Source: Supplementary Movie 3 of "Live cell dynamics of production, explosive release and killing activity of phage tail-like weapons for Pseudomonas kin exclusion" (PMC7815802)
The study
The authors study R-tailocins, contractile phage tail-like particles encoded in the genomes of plant-beneficial Pseudomonas, and their role in competition between closely related strains. Pseudomonas protegens CHA0 encodes two, tailocin #1 and tailocin #2.

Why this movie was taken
It is one of three time-lapses following both tailocins in live CHA0 cells after induction with mitomycin C, a DNA-damaging drug that also inhibits cell division. No competitor strain is described here. The sheath proteins are tagged at their native chromosomal loci: tailocin #1 with mScarlet-I (magenta), tailocin #2 with sfGFP (green). The frames show one panel, with fluorescence overlaid on a transmitted-light (phase contrast) image; cells look dark. Strong overlapping signal appears white. Brightness was artificially enhanced in the matching figure, and apparently here. Cells lie on an agarose patch containing mitomycin C, at 22 °C; other induced cells lie outside the frame. One image every 2 min; the clock gives minutes after induction (70 to 184). White arrows mark cells chosen by the authors. Scale bar 5 µm.

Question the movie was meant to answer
Where and when does each tailocin signal appear, inside or outside the cells, and what happens to the cells over time?

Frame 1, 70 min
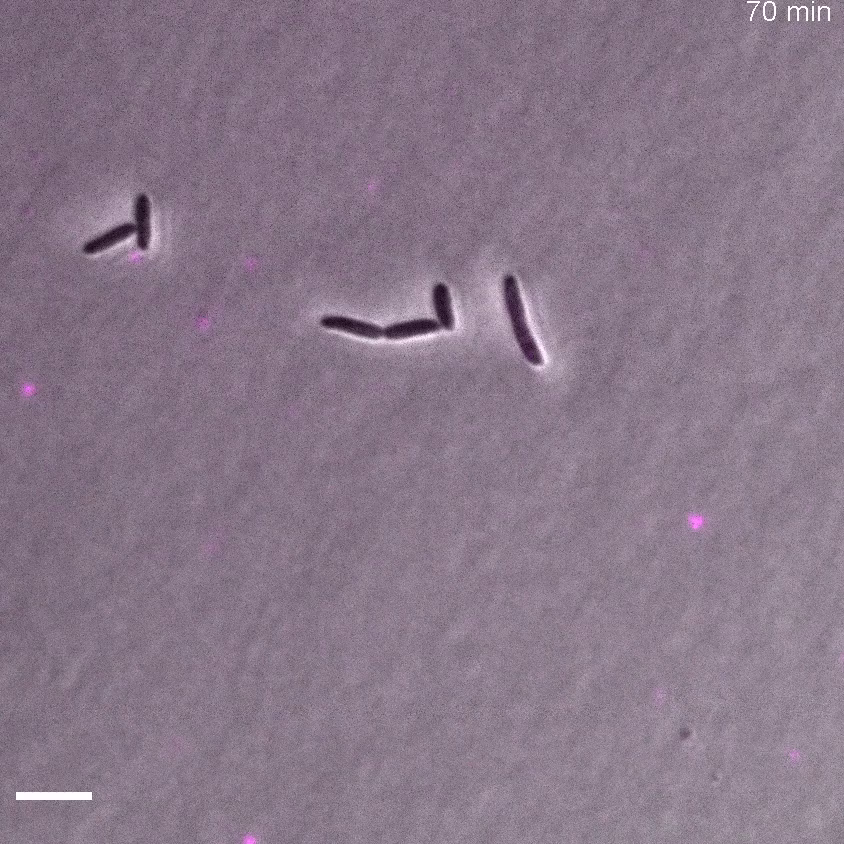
These Pseudomonas protegens CHA0 cells carry two R-tailocins, headless phage tail-like particles in which a contractile sheath surrounds a rigid tube. In related pseudomonads, DNA damage activates RecA, which relieves repression of the tailocin genes. Particles then assemble in the cytoplasm, and holin and endolysin rupture the producer to release them. A released particle that binds a susceptible relative contracts, drives its tube through the envelope and depolarises the membrane. Producers therefore die to arm their kin. With mScarlet-I on the tailocin #1 sheath and sfGFP on the tailocin #2 sheath, the movie can test whether one cell makes both, where they gather, and whether lysis frees them.

At 70 min of mitomycin C, all six rods are still phase-dark with sharp outlines, so their envelopes are holding in dense cytoplasm. Two remain joined at a constriction, probably a division begun earlier, and the lone rod, about 6 µm long, may be elongating with division blocked. No cell shows a distinct sheath focus of either type; the lone rod has only a faint mScarlet-I tint. Assembly is thus not yet detectable, though dim sheath protein could be hidden. The mScarlet-I spots outside the cells may be tailocin #1 from cells lysed earlier or elsewhere, but fluorescent debris is possible.

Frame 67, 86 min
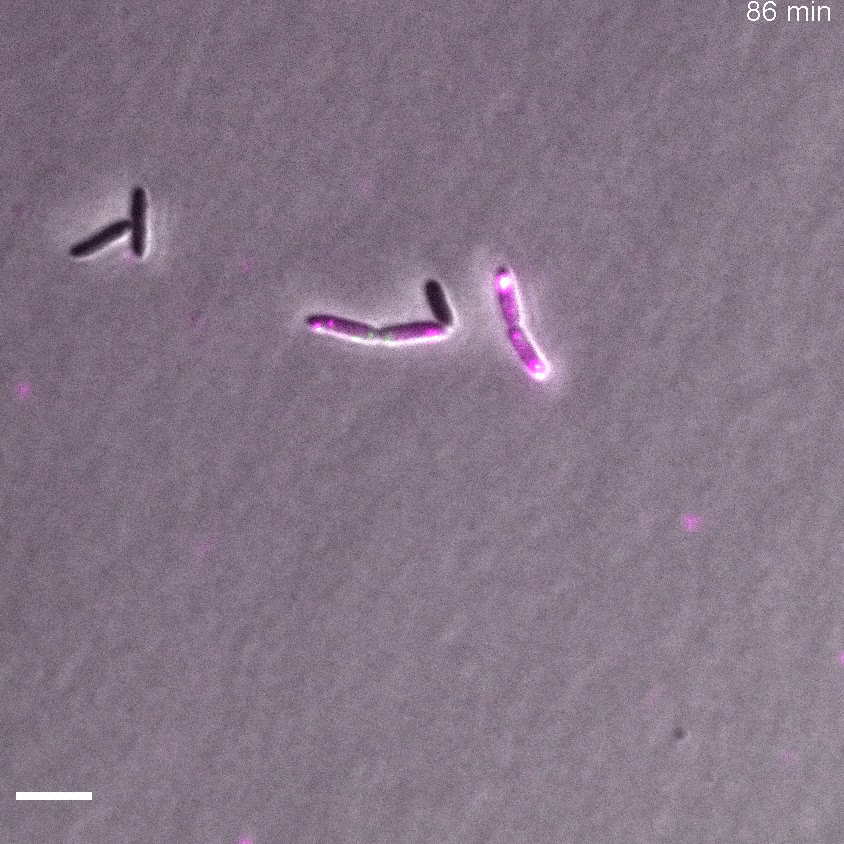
Tailocin production has now switched on in some cells. The lone rod leads: small tailocin #1 foci appear at 72 min, and by 78 min they are bright near both poles, with signal filling the cytoplasm by 86 min. The joined pair follows from about 80 min, tailocin #1 brightest toward the outer ends and weak tailocin #2 foci near the shared septum, so both types seem to arise in one cell but gather in different places. Sheath protein is probably assembling into particles that the dense nucleoid pushes poleward. The white cores in the lone rod suggest tailocin #2 there too, though enhanced brightness and the phase halo could mimic overlap.

The other three rods remain dark, so induction is staggered, perhaps reflecting differences in DNA damage; fluorophore maturation also delays the signal. All cells stay intact, and producers and most non-producers have clearly lengthened. The lone rod now constricts at midcell, so my earlier suggestion that its division was blocked looks wrong.

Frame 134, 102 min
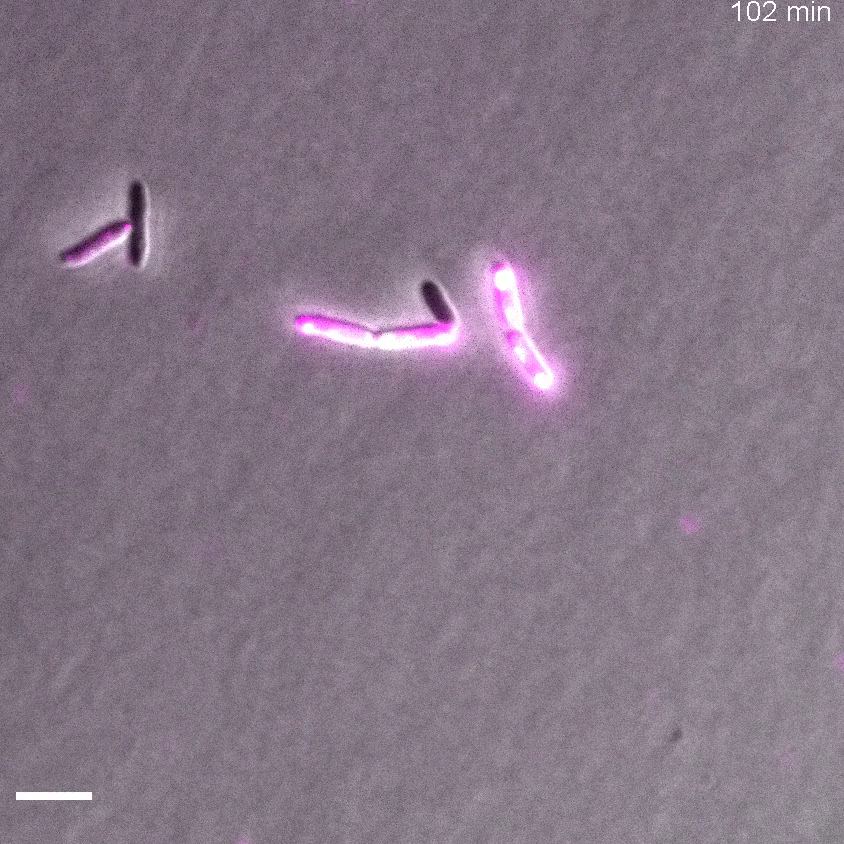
The producers are stockpiling both tailocins rather than releasing them. Sheath signal rises steadily in the lone rod and the joined pair, while both keep their dark outlines, so the surrounding glow is probably glare from enhanced signal rather than escaped particles. In the lone rod, tailocin #1 now fills most of the length, while tailocin #2 gathers in clusters: those at the poles enlarge, and by 98 to 102 min others flank the constriction, with dimmer stretches between. They lie inside the phase-dark body, so the halo cannot explain them. This fits particles packing into spaces the nucleoids leave free, as protein aggregates do at the poles and midcell of E. coli (PMC3636022), though nothing here marks DNA.

In the pair, the tailocin #2 foci strengthen on both sides of the septum, and the whitening there is tailocin #2 growing beneath spreading tailocin #1 glow. At lower gain, in Supplementary Movie 2, the same pair keeps its separation at 102 min: tailocin #1 foci lie toward the outer poles and tailocin #2 is strongest beside the septum.

One cell of the distant pair becomes a producer, its tailocin #1 signal emerging around 98 to 102 min. Its neighbour lengthens but stays dark, as does the short rod, which barely grows. Neither constricted structure has separated, so division may be stalled late.

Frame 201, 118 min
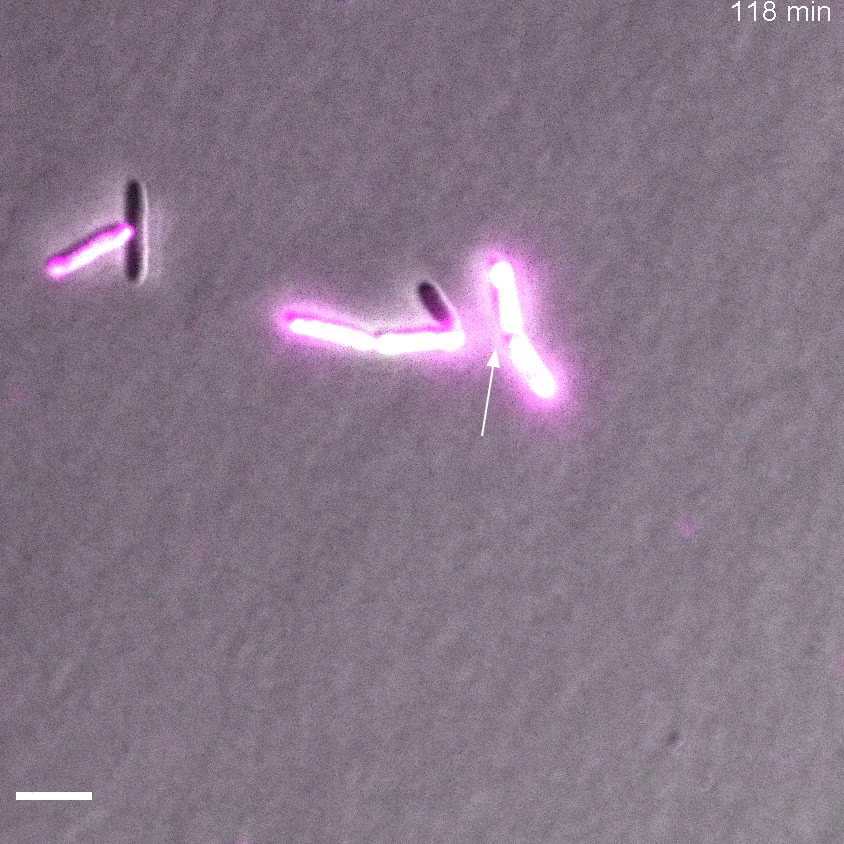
The producers keep adding sheath protein without releasing it: none loses its body or sheds a burst of signal. In the lone rod, now marked by the authors, the dimmer stretches between tailocin #2 clusters close gradually until both halves glow almost end to end. Continued synthesis and assembly probably crowd the cytoplasm with particles, but the enhanced signal is saturated, so a real loss of nucleoid-excluded spacing cannot be judged. Its widening halo grows smoothly in step with brightness, as glare would. A sharper notch and bend at midcell suggest constriction has advanced, without clear separation.

The joined pair whitens along most of its length because both tailocins are filling it. At lower gain, in Supplementary Movie 2, they still occupy different places at 118 min: tailocin #1 in the outer poles, tailocin #2 through the cytoplasm and brightest beside the septum. Smaller tailocin #1 foci move poleward; one joins the pole beside the short rod by about 110 min, and another closes from 1.6 to 1.3 µm from the opposite polar focus between 102 and 118 min. Both signals favour one flank in every producer, so that bias is probably an offset from the phase image.

The distant producer brightens strongly, with tailocin #1 concentrated at its outer pole and tailocin #2 probably joining from about 110 min, and lengthens about as much as its dark neighbour, so production has not yet stopped growth. The short rod remains dark and nearly unchanged.

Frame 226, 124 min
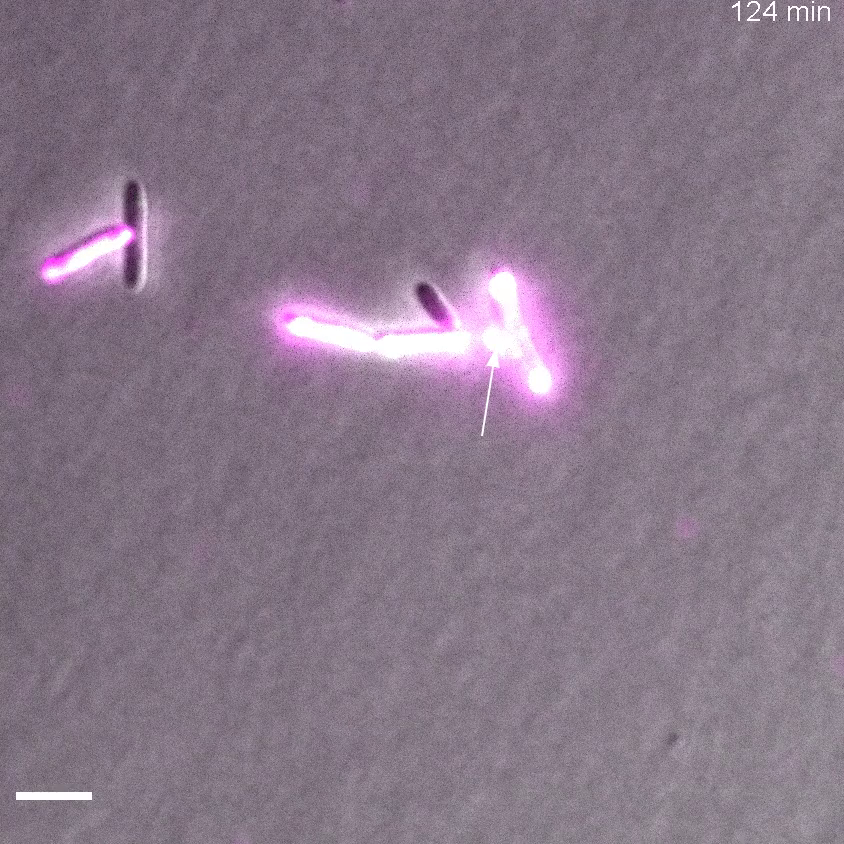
The lone rod has burst, the first lysis in this movie. It holds its form through 122 min, and by 124 min a bright mass of sheath signal sits outside it, beside the midcell constriction where the authors' arrow points. The cell body dims between two bright polar remnants, which have drawn closer together, as expected when turgor is lost. Release thus takes under 2 min after about 50 min of accumulation, fitting a timed holin-endolysin attack, though neither protein is visible here. The wall probably failed at the division site, where remodelling may weaken it. In P. aeruginosa, pyocin endolysin also causes abrupt bursting, often in long or dividing cells (PMC4834629).

Both halves empty together, suggesting they still shared cytoplasm. Material left at the poles may be packed too densely to escape at once. The expelled mass carries tailocin #2 as well as tailocin #1, and it lies clear of the cell body, so both appear to be released. Saturation hides their ratio, and sheath signal cannot show whether particles are complete.

The joined pair stays intact beside it, and the distant producer still lengthens slightly, so lysis is timed cell by cell.

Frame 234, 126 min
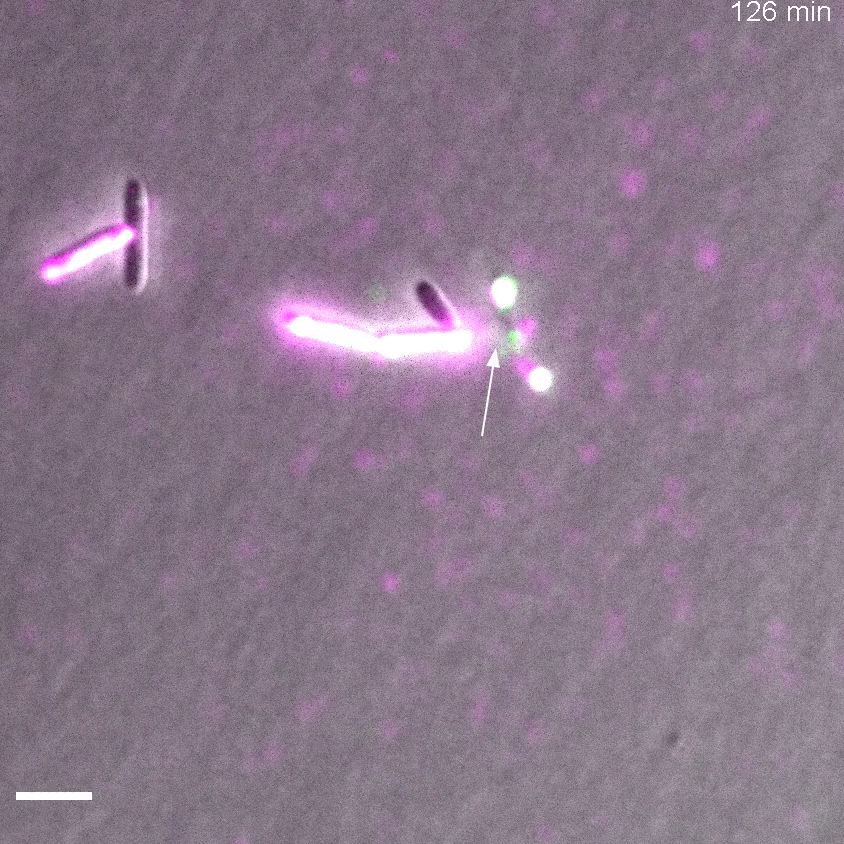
The burst cell is now dispersing its tailocins into the surroundings. The expelled mass beside the midcell constriction has largely gone within 2 min, and faint tailocin #1 spots appear across the field, some more than 25 µm away. Free diffusion in a thin liquid film could carry particles of about 100–200 nm that far, probably after an initial push from turgor. Each spot could be one particle or a small cluster, blurred by motion or defocus. Their sudden appearance points to this lysis, although unseen cells may contribute.

The rod-shaped body has vanished, but two rounded remnants persist at its former poles, supporting slower escape of densely packed material. Both sheath signals overlap there, with a tailocin #2 fringe, and a small tailocin #2 spot remains near midcell. Dispersed tailocin #2 is scarce; it may be less abundant, dimmer or retained longer.

The adjacent pair and short rod keep their outlines, so this release causes no immediate lysis of its neighbours.

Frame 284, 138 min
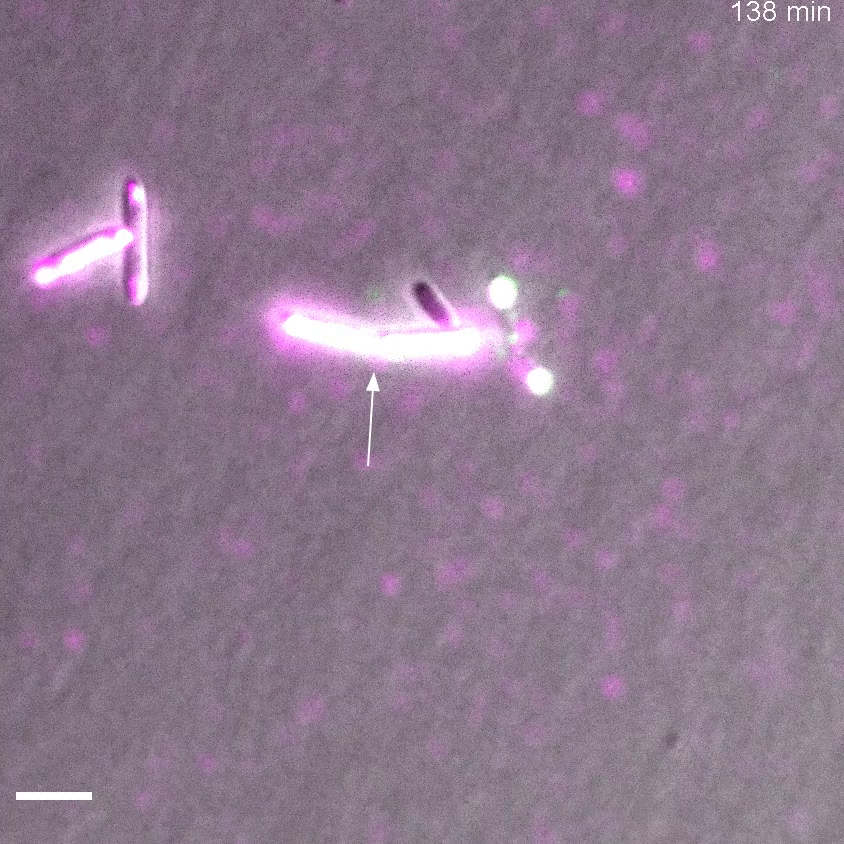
A late responder has now switched on: the distant producer's dark neighbour. Its first sign is a tailocin #2 focus on its flank, faint at 122 min and distinct by 126 to 128 min. A small tailocin #1 focus then appears about 1.2 µm away, nearer the pole, at 126 to 128 min, followed by tailocin #1 near the other pole, and by 138 min there is signal along its length. The tailocin #2 focus brightens locally, unlike the even phase halo, so this cell makes both types and again starts them in different places. Growth of the foci argues for assembly inside rather than captured particles. Tailocin #1 repeats the pole-first pattern of the lone rod, about 55 min later, while the cell still lengthens. The tailocin #2 focus preceded the neighbouring burst, so that lysis did not trigger production.

Many released tailocin #1 spots hold position for 12 min, so my picture of free diffusion fits only their initial spread; they probably then stick to agarose or glass. A few new spots settle later. The burst cell's polar remnants do not dim, so they are stable aggregates rather than slowly emptying stores.

The marked pair remains intact and saturated. The short rod stays dark and outlined beside the debris, consistent with self-resistance, though exposure is unmeasured.

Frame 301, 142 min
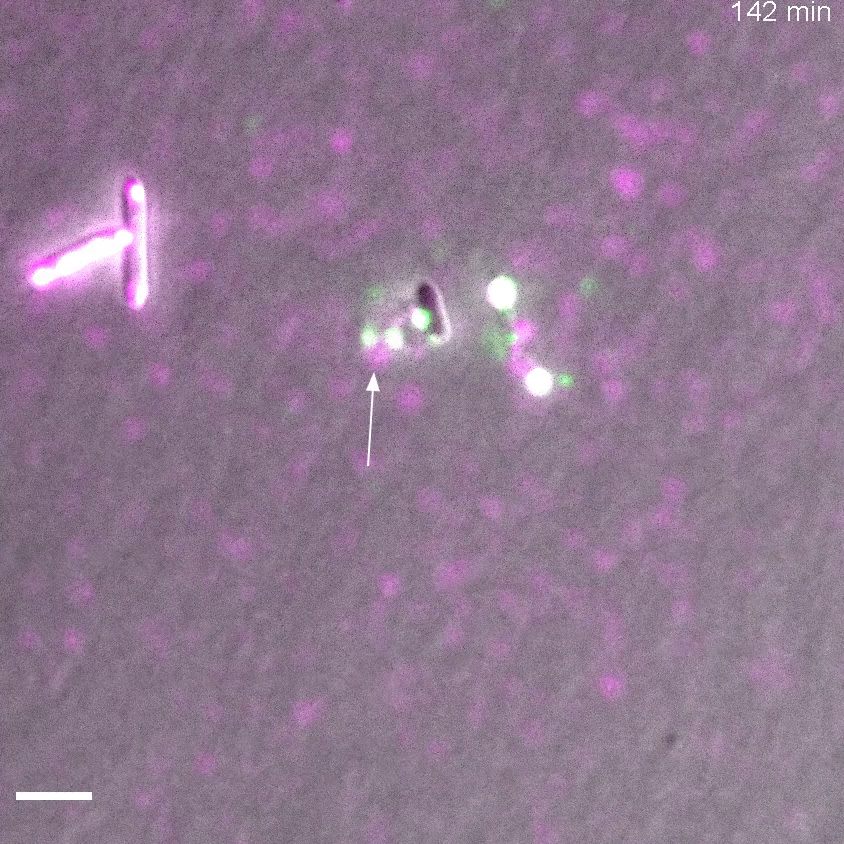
The joined pair has burst, the second lysis in this movie, releasing its tailocins. Both cells keep their form at 138 min, but by 140 min both bodies are gone and a hazy cloud of tailocin #1, with some tailocin #2 close in, surrounds them. By 142 min the cloud has thinned into many new tailocin #1 spots across the field. Both halves fail within the same 2 min, again suggesting shared cytoplasm, and lysis comes about 60 min after the first sheath signal, close to the lone rod's 50 min, as a timed programme would predict.

The compact remnants are mainly tailocin #2. At lower gain, in Supplementary Movie 2, the intense tailocin #1 stores at the pair's outer poles have vanished by 140 min, and what stays, near the former septum and beside the short rod, shows tailocin #2 without detectable tailocin #1; some tailocin #1 overlaps only at the enhanced brightness here. Retention is therefore not strictly polar as I had implied, and it follows tailocin type: tailocin #1 escapes, while part of the tailocin #2 remains, probably bound or aggregated. Tailocin #2 spots are few and mostly near debris.

The short rod pivots as its neighbour collapses but stays dark and intact. Both distant producers remain whole, and the later one is brightening.

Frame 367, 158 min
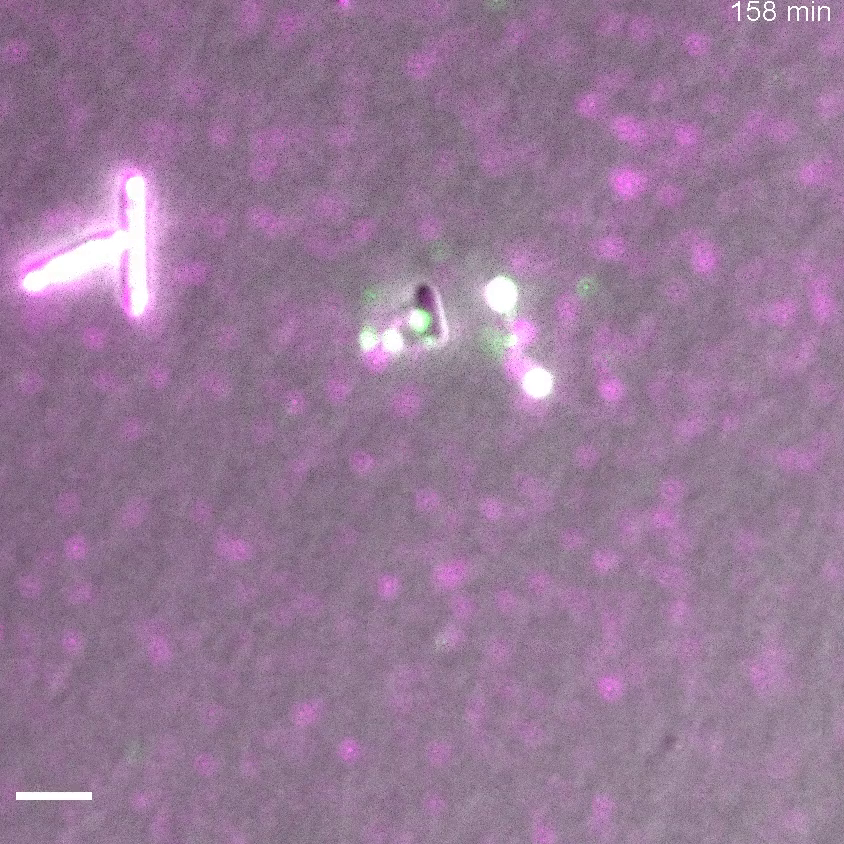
The two distant producers are still loading tailocin and neither has burst. The late responder catches up fastest: sheath signal that was strongest at its poles at 142 min fills the stretch between them by about 150 min and is nearly saturated by 158 min. Both cells still lengthen slightly and keep their dark edges, so their envelopes are holding while synthesis continues. Tailocin #2 is bright along both rods together with tailocin #1, but saturation hides the ratio. The older producer is now nearly 60 min past its first signal, about when the pair lysed, so if the programme is timed it should be close to bursting.

Outside the cells, tailocin #1 keeps building up although nothing in view lyses. About three quarters of the spots present at 142 min hold position, new ones settle, and a faint haze strengthens between them. Cells bursting outside the frame may supply it, and mScarlet-I on released sheaths may still be maturing. Isolated tailocin #2 spots come and go within minutes, so some of this material is mobile. The compact remnants persist and brighten slightly, and the short rod beside them stays dark, intact and unlabelled, as a self-resistant non-producer would.

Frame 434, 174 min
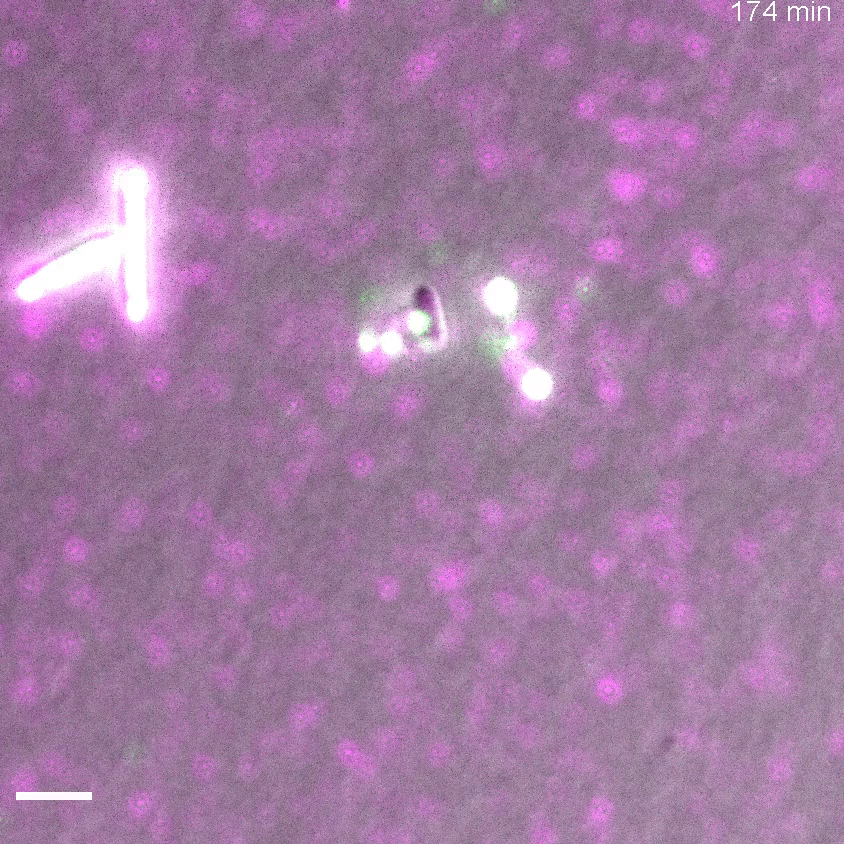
The two distant producers are still accumulating tailocin without lysing. Sheath signal now saturates nearly the whole length of both rods, their glare widens steadily, and they lengthen only slightly, so their envelopes still hold. The older producer is more than 70 min past its first signal, compared with about 50 and 60 min for the cells that burst, so my prediction of imminent lysis at 158 min was too strict. Lysis timing evidently varies between cells, perhaps with how quickly holin reaches its triggering level. The late responder, at about 46 min, is not overdue.

A tailocin #1 patch beside the older producer's outer pole brightens in one step between 160 and 162 min and then holds. Released material settling there fits better than leakage, which should keep adding signal, but slow escape cannot be excluded.

Most dispersed tailocin #1 spots persist, more settle, and the haze between them deepens, still without any lysis in view. Remnants of both burst structures also brighten and the pair's look whiter, although no living cell feeds them. Maturing mScarlet-I or newly stuck particles could explain this, and focus could contribute. Beside them, the short rod stays dark and intact more than 30 min after the pair's lysis, further supporting self-resistance.

